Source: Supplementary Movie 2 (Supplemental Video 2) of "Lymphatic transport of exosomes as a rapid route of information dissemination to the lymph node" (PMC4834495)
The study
The authors label exosomes (small vesicles secreted by cells) with fluorescent dyes and study how they are handled by lymphatic endothelial cells in culture and by the lymphatic system in live mice.

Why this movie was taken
It is part of the in vivo imaging. An anaesthetised eight-week-old male Balb/C mouse, with hair removed from the tail and back, was injected intradermally at the tip of the tail with 10 µg of exosomes in 10 µl PBS, most likely from the human ovarian cancer line HEY (the caption does not name the source). The camera views, through the skin, the region of the two draining lymph nodes (called sciatic or sacral), one in the upper and one in the lower part of the field. Single grey-scale panel; brightness reports the near-infrared dye IRDye 800CW on exosomal proteins. The methods give 1 frame per second, 50 ms exposure, starting just before injection and continuing for 20 min; the video plays at 10X speed. No clock or scale bar is printed.

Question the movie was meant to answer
Does the near-infrared signal over the draining nodes change after the injection, and if so when, where and how?

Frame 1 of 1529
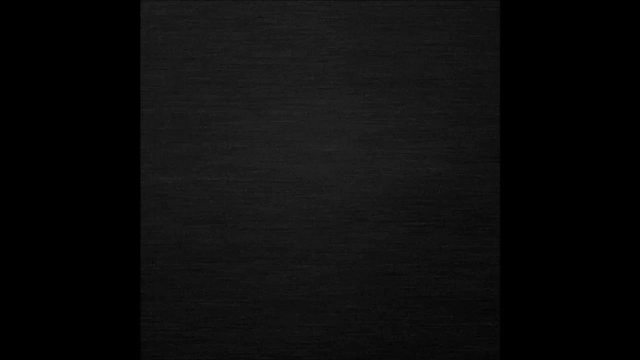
The lymphatic drainage of a mouse tail is being watched at its first filters, two lymph nodes lying under the skin. In the tail dermis, blind-ended initial lymphatics take up interstitial fluid, together with particles too large to enter blood capillaries easily, through flap-like junctions between endothelial cells. Collecting vessels then carry this lymph toward the body: their muscle-wrapped segments contract in sequence and their valves prevent backflow. In nodes generally, lymph enters the subcapsular sinus, where macrophages can capture particles, while the remainder flows on to efferent vessels.

The experiment tests whether exosomes, typically about 30–150 nm across, follow this route. A 10 µl intradermal injection should also raise local tissue pressure and so help push fluid into the initial lymphatics. IRDye 800CW reports labelled exosomal protein, so free dye or detached protein could travel the same way and look identical.

At present the nodes and their vessels hold no detectable label: neither a node-shaped focus nor a vessel-like line rises above the faint, uneven haze, which is probably weak tissue autofluorescence, scattered light and camera noise. This fits a pre-injection baseline. The nodes are surely present but have nothing to reveal them, so any later focal brightening can be attributed to arriving dye.

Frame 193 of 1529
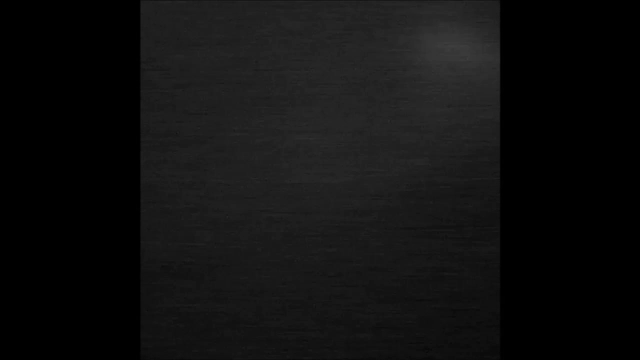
Lymph carrying the dye has now reached the upper draining node. Its region stays at baseline until about frame 121, shows a faint focus by 127–130, and brightens further through 145 and 193. The movie prints no clock; if one image was taken each second and fills about three video frames at the stated 10X speed, the label arrived roughly 40 seconds into the recording. Diffusion would take far longer to move 100-nm vesicles several centimetres from the tail tip, so they were almost certainly carried by flow, driven by injection pressure and probably vessel pumping.

The glow's soft edge probably reflects scattering in overlying tissue, so the node's true outline and any feeding vessel remain unresolved. The wider haze flickers from image to image without a clear rise, so the change is local to the node.

The lower node shows no focus. The two sides may receive unequal flow, as in rat tails, where one collecting vessel usually delivers tracer first and more brightly (PMC3744037). Increasing signal means that dye enters faster than it leaves; it does not yet show capture by node cells, or that the vesicles are intact.

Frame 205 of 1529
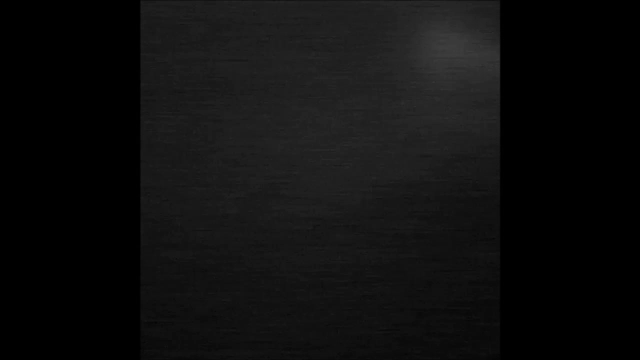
The upper node still holds dye-labelled lymph and is at most filling slowly: over what is probably about four seconds its focus changes little until about frame 202 and is slightly brighter by 205, so delivery at least matches washout. The gain is small, with no distinct pulse yet. Collecting vessels often contract every several seconds, but the node's sinuses probably smooth their output, and noise would hide small steps.

The glow is lopsided, with a shoulder reaching from the node toward the nearby edge of the view that is clearer from about frame 199 onward. This could be dye in an afferent or efferent vessel, or another part of the node filling. No sharp line or moving front separates these possibilities, and a small shift of the animal could contribute.

The lower node remains undetectable, so delivery is still one-sided. The wider haze flickers but does not rise with the focus, so dye is not spreading through the tissue at large.

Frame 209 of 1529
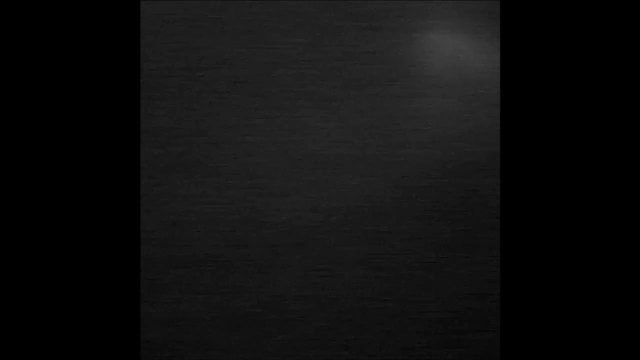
A new surge of dye-carrying lymph is probably starting to enter the upper node. The focus is about a tenth brighter by frame 208 than at 205, and the shoulder between it and the border brightens with it, in what is probably about one second. So short a step could be image-to-image variation, but the gain is concentrated along the node and shoulder while the distant haze stays the same.

The shape of the glow is also more informative. Its upper side has a clearer, slanting edge that runs from the node into the shoulder at the border of the view, already present at frame 207. Dye therefore probably extends beyond a single compact focus, perhaps in a vessel joining the node or in an unevenly filled sinus. Breathing movement or video compression could also have sharpened that edge, and no front moves along it to give a flow direction. The lower node remains undetectable, so visible delivery is still one-sided.

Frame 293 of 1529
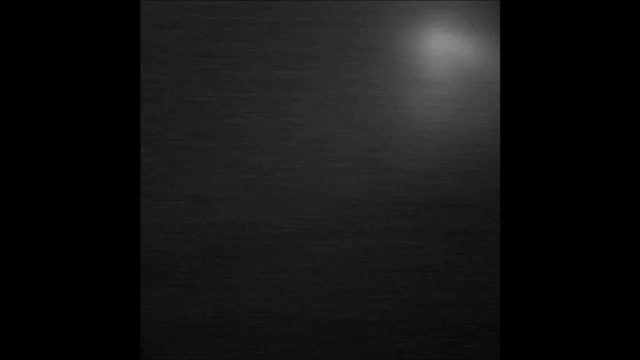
The upper node is loading much more strongly, in surges: over what is probably about 28 seconds its focus goes from faint to the clear brightest point in the view. It rises by about frame 237, stays nearly level to about 283, then climbs steeply by 293. In the second surge the gain begins in the shoulder at the border of the view, by frames 277–286, and only then strengthens at the node's peak. That order suggests the shoulder is, at least in part, an afferent vessel bringing a bolus of lymph into the node; scattering from the node alone would brighten both together. Each surge lasts several seconds, so it may be one large packet or a burst of contractions in the collecting vessel.

The peak stays in place while the signal grows, as expected of a node acting as a reservoir; macrophage capture and slow transit through the sinuses remain equally possible. A weaker glow also extends from the node toward the lower half of the field, clearer from about frame 251, perhaps dye in a deeper part of the node, although uneven scattering could also cause it. The lower node still shows no focus of its own.

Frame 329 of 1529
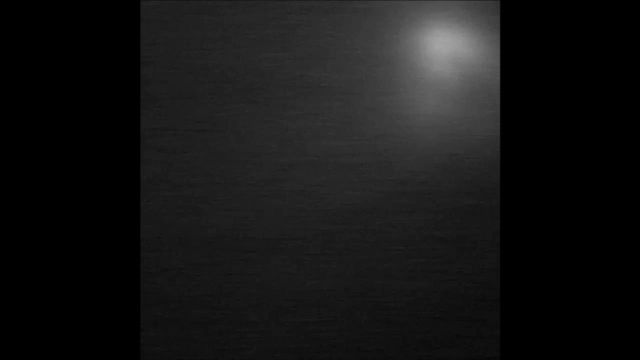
The upper node keeps accumulating dye-carrying lymph: over what is probably about 12 seconds its focus brightens by roughly a sixth, most quickly at first and then in small steps, while the peak barely moves. Delivery therefore still exceeds washout nearly two minutes into the recording, and over a minute after the first dye reached the node. Sustained drainage from the tail, probably helped by vessel pumping and a lingering dermal depot, would explain this.

The label now has a clearer two-armed layout. The shoulder toward the border of the view remains, and the lower side of the focus strengthens into a stubby lobe, continued by a fainter glow toward the lower half of the field. A slight notch between the arms, visible from about frame 311, makes scattering around one compact source less likely than before. The shoulder is the better candidate for an inflow vessel, since it brightened ahead of the node in the last surge; the lobe may be another part of the node or a connected vessel. The lower node still shows no focus.

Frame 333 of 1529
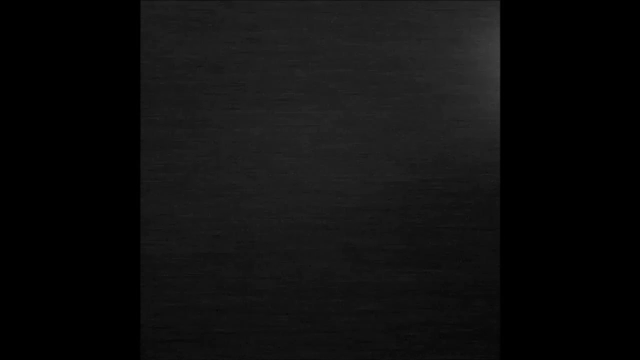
The upper node has almost certainly not emptied; the mouse or the camera has moved, carrying the labelled tissue out past the nearby border of the view. At frame 330 the bright focus and its lower lobe are still intact but already displaced slightly toward that border. By frame 333, probably the next acquired image, only a dim glow remains along the border. Lymph washout or loss of dye would be expected to fade the node in place, and much more slowly, given that it took about a minute to fill. A gasp or limb movement under light anaesthesia, or repositioning by the experimenter, would explain the shift.

The haze near the border dims as the node leaves, so part of it was probably light scattered from the node. Neither delivery nor retention can be judged now, and brightness here cannot be compared with earlier values. No second focus has come into view at the lower node.

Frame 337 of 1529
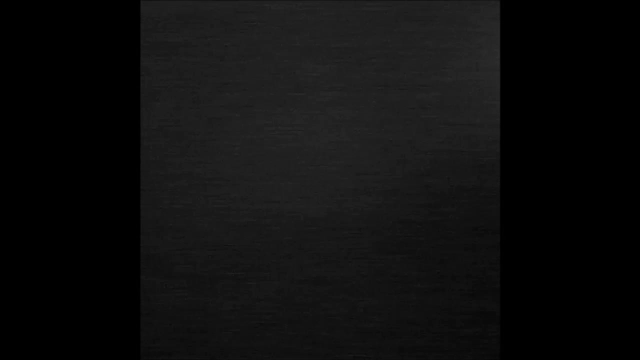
The labelled node now lies almost wholly outside the view. Over what is probably one or two seconds, the last glow along the border fades to a trace, as expected if the tissue has slid further the same way and less of the node's scattered light reaches the camera. The node probably still holds its dye, because lymph that took about a minute to load it is unlikely to clear in seconds, but nothing here measures that directly.

The displacement has lasted only about two seconds so far, so a gasp or twitch, from which the body should spring back, remains as possible as a lasting change of posture or deliberate repositioning of mouse or camera. The tissue now in view shows only a diffuse, baseline-like haze, with no focus or vessel-like line. That is not evidence that the lower node is empty, since it may no longer be in the field.

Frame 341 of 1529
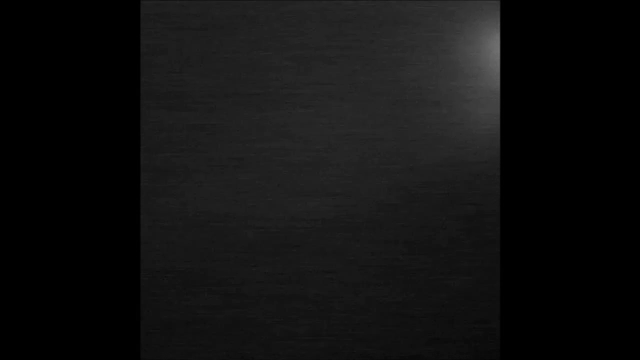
The labelled node is sliding back toward the view, so the dye it collected was still there while it was hidden. Only a trace remained at frame 337, but by frame 339 a broad glow is back along the same border, and it is unchanged at 341. Refilling an emptied node within about a second is implausible when the first filling took about a minute, so this supports movement rather than washout.

The shift is at least partly reversible within a few seconds, which suits a deep breath, stirring under light anaesthesia, or handling of the tail at least as well as deliberate repositioning.

A weaker glow again extends below the brightest part, suggesting that the lower lobe is returning with the node. The haze nearby rises too, as expected of scattered light. The peak is probably still outside the view, so net loading cannot be judged, and no lower focus is visible.

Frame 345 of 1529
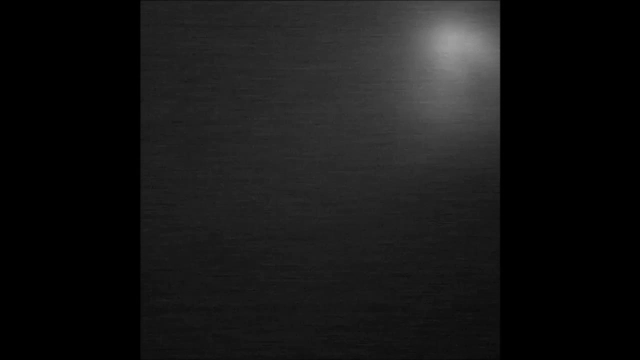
The labelled upper node is back in view with its dye load, confirming that the mouse or camera moved and that lymph had not washed the label out. Most of the return takes about one acquired image: the peak is still beyond the border at frame 341, well inside the view at 342, and hardly farther in by 345. The whole excursion probably lasted only about four seconds, and so abrupt a recovery suggests a gasp or body twitch relaxing, or a quick repositioning.

The shoulder toward the border and the lower lobe return in the same arrangement around the peak. They therefore belong to the animal's tissue and are not fixed unevenness in the camera's background, although light scattered within that tissue would move with it too. The haze near the node rises again as it enters, as expected of scattered light.

Net loading during the excursion cannot be judged, because position alone changes the signal. With the field roughly restored, the lower node's lack of a focus again suggests one-sided delivery.

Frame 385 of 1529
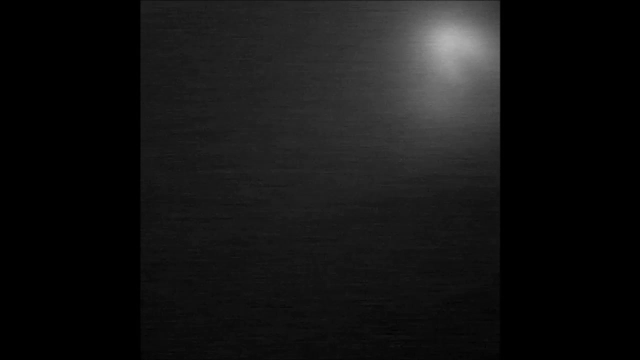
The upper node is again visibly gaining dye-carrying lymph, so delivery from the tail still exceeds washout about two minutes into the recording. Its peak sits in nearly the same place as at frame 345 but is clearly brighter, which makes a fair comparison possible after the excursion. The haze far from the node does not rise with it, so a general increase in illumination or camera gain is unlikely.

The gain is uneven: the node changes little until about frame 365, then brightens through 378 and 385. A small shift toward the border and back, the return falling between 365 and 372, may hide some of the earlier loading, so this is weak evidence for another surge in lymph delivery.

The lobe below the peak brightens with it, and the notch beside the shoulder stays clear. Both arms probably belong to one connected, filling lymph space, though scattering blurs their boundaries. The lower node still shows no focus.

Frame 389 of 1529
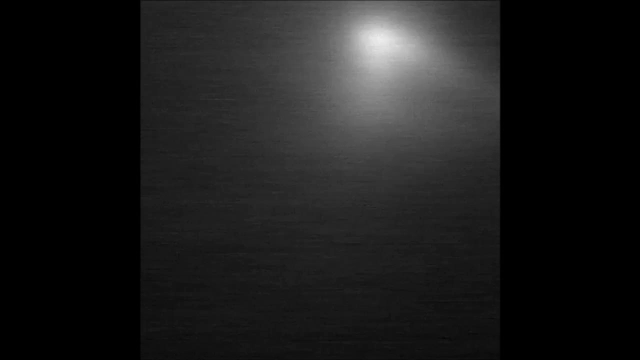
The mouse or the camera has shifted again, this time carrying the labelled upper node well inward from the nearby border. The move is complete by frame 387, probably within one acquired image, and the peak then holds its new place through 389. The lobe and shoulder travel with the peak, so this is tissue displacement and not dye flowing into a new site.

The node also looks about a third brighter, but the jump coincides with the move. Filling has so far taken several seconds for each surge and is unlikely to accelerate so sharply just then; a shallower node, less overlying tissue or stronger excitation nearer the field centre would explain it better. Some real loading may be included, but cannot be separated.

The shoulder, previously cut off by the border, now slants away and fades within the view, while tissue above it stays dark. This favours a directional extension, probably a vessel blurred by scattering, though its altered angle suggests the tissue also tilted. The lower node still shows no focus.

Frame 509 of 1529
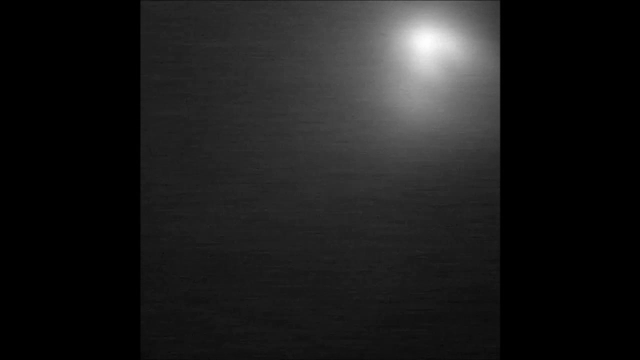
The upper node is still gaining dye-carrying lymph nearly three minutes into the recording, so delivery from the tail continues to exceed washout. By frame 391 the labelled tissue has slid partway back toward the nearby border, and it then stays almost still. The node dims by about a tenth on that return, so position did account for part of the earlier jump, but it remains clearly brighter than before the move. The rise that follows, at a nearly fixed position, can be read as loading: quickest up to about frame 421, almost level after that, and slightly upward again at the end. The peak is now near the top of the display range, which may hide further gain.

The lower lobe brightens too, trailing away as a broad, weaker glow, and the notch beside the shoulder is clear again. Both arms keep filling with the node, as connected sinuses or vessels would, but no moving front shows flow direction here. The lower node still shows no separate focus.

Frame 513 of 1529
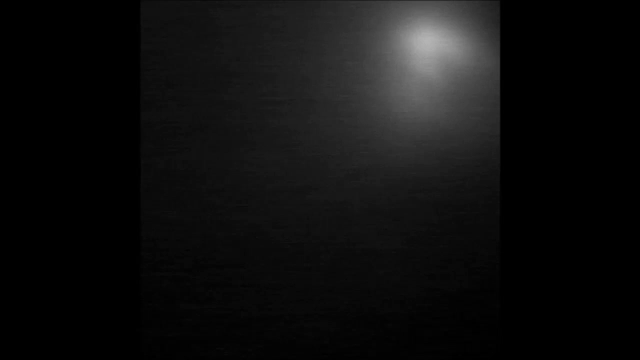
The upper node has almost certainly kept its dye. The drop in brightness comes from how the signal was recorded or displayed, because it is complete within one acquired image and one rescaling fits the node, its lobe and shoulder, and the surrounding haze alike: about three-quarters of the previous contrast with a darker zero level. Lymph washout would fade the node gradually and leave distant haze largely unchanged, while movement would displace the focus. Here the peak, lobe and shoulder hold their places.

From frame 510 to 513 the node then stays about equally bright, with no loss or gain clear enough to separate from flicker. Raw brightness before and after this step cannot be compared directly, so loading is best judged from a new baseline, now with room below saturation. No dye-specific change hides under the step. The lower node shows no focus, but a faint one would now be harder to see.

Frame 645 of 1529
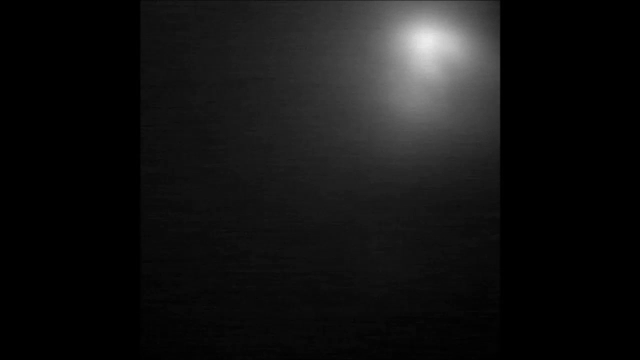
A discrete bolus of dye-carrying lymph enters the upper node, so its delivery is pulsed and not steady. By frames 613–619 extra brightness appears in the shoulder at the border of the view; it reaches the peak over 619–628, and the outer shoulder then falls back while the node keeps the gain. Light scattered from the node could not brighten the shoulder first, so the shoulder is probably the blurred afferent vessel, carrying lymph inward from that border. The passage takes a few seconds, as one large packet or a short burst of contractions might.

Overall the peak brightens by roughly a third since frame 513 without moving, rising to about 557, changing little to about 601, then stepping up with the bolus. The far tissue stays nearly black, which argues against another display reset. The tail depot is therefore still supplying label about three and a half minutes in.

The rounded glow beyond the lower lobe strengthens as much, in proportion, as the peak, so it is probably dye in a deeper part of the node or an adjoining vessel. At the lower node there is at most a first hint of signal from about frame 560 onward, too faint to see in single images.

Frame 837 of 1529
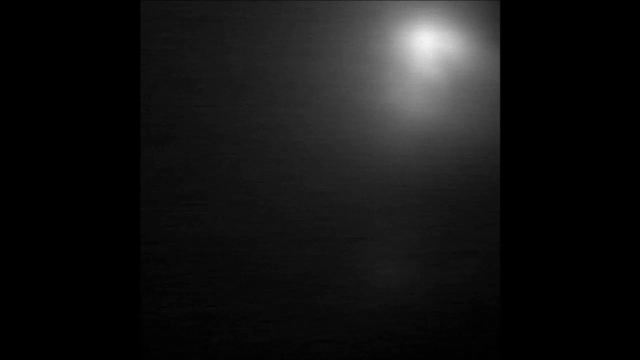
The lower node is now receiving labelled lymph. A faint, soft focus becomes visible by about frames 690–715, a little under four minutes in, and holds at that level through 837. A weak band above it appears at about the same time and runs into the upper node's glow, so no dark gap separates the two, but the focus and band both stand out from the tissue on either side, as scattered light from the upper node alone should not. Drainage is therefore two-sided but very unequal, with the second node visibly lagging by roughly three minutes. A slower collecting vessel on the other side of the tail would explain this, as rat tails show (PMC3744037); dye crossing from the upper node along the band is the alternative. The true arrival may be somewhat earlier, since so weak a signal is easily hidden.

The upper node gains another discrete step, between about frames 754 and 769, again starting in the shoulder and then reaching the peak. It then holds level or sags slightly. The upper peak does not change as the lower focus appears, so the two nodes are loaded at different moments, as separate feeding vessels would do.

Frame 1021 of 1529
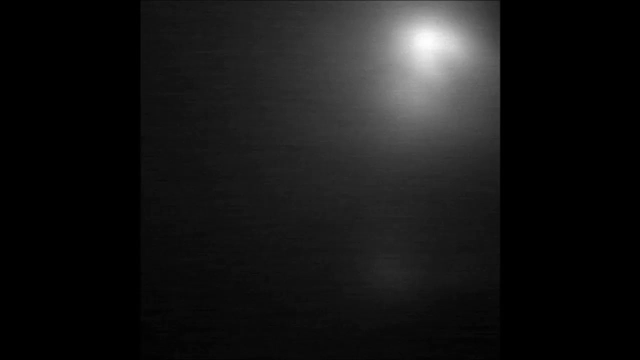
Both draining nodes gain dye-carrying lymph in separate steps, nearly six minutes into the recording. The lower node moves first: between about frames 862 and 885 its focus gains nearly half over the surrounding tissue while the upper node stays flat, and it then holds level. The upper node holds nearly steady until about frame 935, then brightens by 960 without shifting; its shoulder brightens toward the border through about 976 and falls back by 985, while the node keeps its gain. Such independent steps suggest boluses arriving through two different collecting vessels, and they rule out a common change in display gain.

The tail depot is therefore still supplying label to both sides. The upper node's center now sits at the display ceiling, so its flat peak afterward cannot show that loading has stopped.

The band reaching from the lower focus toward the upper node is now steady and gains along with the focus. It could be a deeper part of the lower node or a blurred vessel; no front moving along it shows a link between the nodes. Delivery remains very unequal.

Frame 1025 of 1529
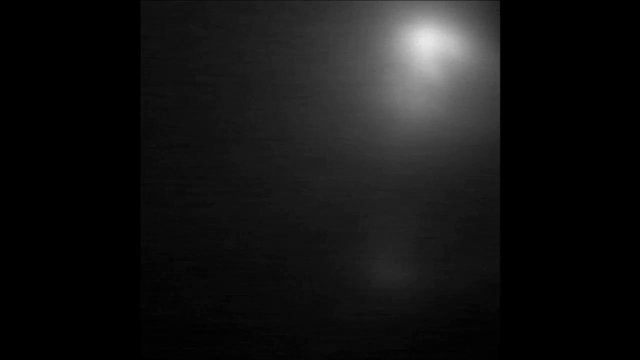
The lower node receives another bolus of dye-labelled lymph across this short interval, while the upper node has most likely kept its dye. The upper peak drops just below the display ceiling, already by frame 1023, but its lobe, shoulder and surrounding haze all fall by the same eight percent and hold their places, so this is a small rescaling of the display and not washout or movement. The lower focus should have dimmed by the same amount. It instead becomes brighter, and a rescaling that dims everything else cannot do that.

Real label has therefore been added at the lower node. The display change may mark a join in the recording with some time left out, so the true speed of this gain is uncertain. The band above the lower focus is also slightly stronger than the rescaling predicts, and probably fills with it.

With the peak off the ceiling, the notch between shoulder and lobe is clear again, and the rounded patch beyond the lobe stands out. This supports a persistent second pool of dye beside the upper node's peak, perhaps a deeper part of the node or an adjoining vessel. Delivery remains very unequal.

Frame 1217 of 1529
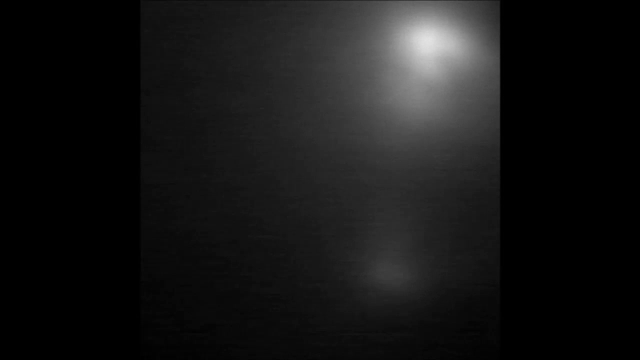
The lower node gains in two clear steps, while the upper node stops gaining. The first step, already begun by frame 1025, finishes by about 1036; the focus then changes little to about 1195 and steps up again by about a third through 1217, without moving. Faint extra light at the border of the view, level with this node, at about 1189–1192 comes just before the second step and may be a bolus approaching through its feeding vessel. The upper peak does not brighten in either step, so neither scattered light nor display gain explains them. Packets arriving through a separate collecting vessel would.

Steps at this node come tens of seconds apart. Healthy mouse tail vessels have been measured at about seven packets a minute (PMC6639358), so each step may be an unusually large packet or a burst of several, with smaller ones lost in the haze.

The upper node's slow dimming, by about three percent, lies below the display ceiling; delivery and washout may be near balance, and bleaching could contribute. The band above the lower focus strengthens together with it, as a filling vessel or deeper part of that node would, though no front shows flow between nodes.

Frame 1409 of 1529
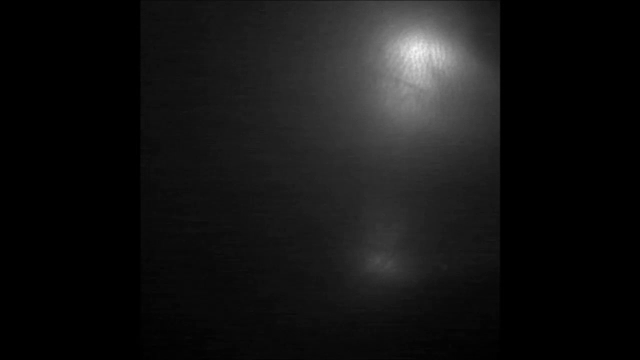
The upper node takes up one more bolus of dye-labelled lymph and then slowly loses a little brightness, while the lower node adds a small step. The upper peak climbs by several percent between about frames 1231 and 1250, still in its old place and focus. From frame 1281 to 1409 it sags by a few percent, its lower pool by less; slow washout, bleaching or drift in illumination could all cause this. The lower focus rises slightly at about 1336–1350 and holds, so its supply has not ended.

Between frames 1255 and 1261 the view itself changes: the two foci move closer together, each toward the field centre by about a tenth, and fine texture appears over both. That pattern fits refocusing or a changed camera distance better than tissue movement or lymph flow.

The pores, streaks and oblique dark line over the upper node are probably skin relief, such as follicles and a crease, lit from beneath by dye in the deeper node. They should not be read as node sinuses or lymphatic vessels. The soft edges seen before were therefore partly defocus. The upper node's main focus, shoulder and lower pool survive the sharpening, so its uneven dye distribution is real.

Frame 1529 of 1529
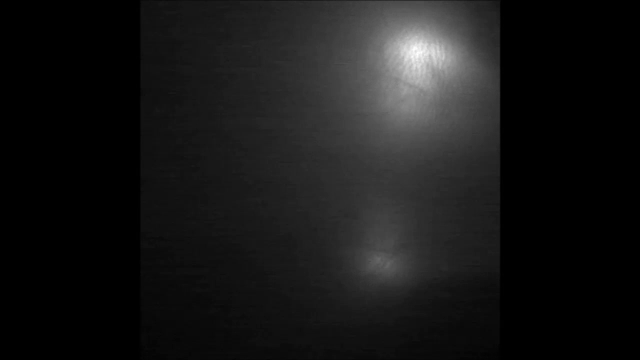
Each node receives a further bolus of dye-carrying lymph before the movie ends, and this time the lower node's supply route can be seen. From about frame 1450 a faint line brightens from the border of the view to the lower node; it is clear by 1456–1459 and gone again by about 1471. As it passes, the focus gains about two-fifths, mostly between 1459 and 1477, and holds. This looks like a packet travelling through an afferent vessel. It comes from the same border as the upper node's shoulder, probably the tail side, and not from the upper node, so the lower node is fed, at least for this bolus, by its own vessel.

The upper node sags slightly until about 1504, then brightens by several percent through 1519, starting again near the border. The display still has room above its peak, so the gain is measurable; the haze also rises a little and may contribute.

The band above the lower focus strengthens with the bolus, so it is probably a deeper part of that node or a vessel joined to it.

Overall, dye reaches one node early and the other later and more weakly, in discrete boluses. This shows lymphatic delivery of the label; whether vesicles arrive intact or are captured by node cells remains untested here.

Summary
Interstitial pressure and lymphatic pumping carry fluid and particles from the tail skin through initial and collecting lymphatics to the draining nodes, where sinuses and phagocytes can delay or capture them. Here both nodes start without detectable label. The upper node gains a focus by frames 127–130 and loads in uneven steps; in several of them a shoulder toward the nearby border brightens before the peak, as an afferent vessel delivering a bolus would. A lower pool of dye develops beside its peak. The lower node becomes visible at about frames 690–715 and then gains in separate steps near 867, 1023–1036, 1199, 1340 and 1464, but stays much dimmer. Before the last step, a line brightens from the same border to the lower node. The upper node sags by a few percent between late boluses; neither node shows sustained clearance.

The excursions at frames 330–345 and 387 are movement, those at 510 and 1023 are uniform display rescalings, and the one at 1255–1261 fits refocusing. Images are held for about three to four video frames, so at one image per second the movie covers roughly 7.5–8.5 minutes, not the full 20; the two nodes' first visible dye then falls near 40 seconds and just under 4 minutes. These times assume no gaps at the display changes.

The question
Yes: dye signal appears over both nodes after a dark baseline, first and strongly in the upper one (absent to frame 121, faint by 130, clear in 193), then later and weakly in the lower one (visible by 690–715, clear by 1036). Both rise in place, in steps lasting several seconds separated by flatter stretches.

The movie answers where and in what order clearly, but when and how much only partly. The injection moment is not marked, and display changes, depth and saturation limit comparison of brightness. It reports dye arrival, and cannot show whether exosomes remain intact or are taken up by node cells.

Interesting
1. Drainage is strongly unequal, with a lag of roughly three minutes between nodes. This fits a dominant and a non-dominant collecting vessel: in rat tails one vessel shows tracer first and is nearly always brighter (PMC3744037), and mouse tails also have one on each side (PMC6639358). I am confident in the order within this animal, but not in its cause; off-midline injection or tissue depth could add to it. Repeated midline injections with both vessels imaged would test it.

2. Delivery is pulsed and the nodes are loaded independently. Gains at the lower node occur while the upper node is flat, and both nodes' inflow comes from the same border, probably the tail side. This supports two parallel afferents over transfer from one node to the other. The lower node's steps are about 40–60 seconds apart, rarer than the roughly seven packets a minute measured in healthy mouse tails (PMC6639358), so they may be bursts or large packets. Faster imaging of vessel and node together would tell. The weak band from the lower node toward the upper one is present from the time the lower focus appears; its identity is open.

3. Signal persists without clear washout. Capture by sinus macrophages, which bind exosomes on tissue sections (PMC6413714), or continued supply from the tail could explain it; I cannot choose between them. Removing the tail depot midway, macrophage depletion, free-dye and labelled-protein controls, and node sections would separate these.

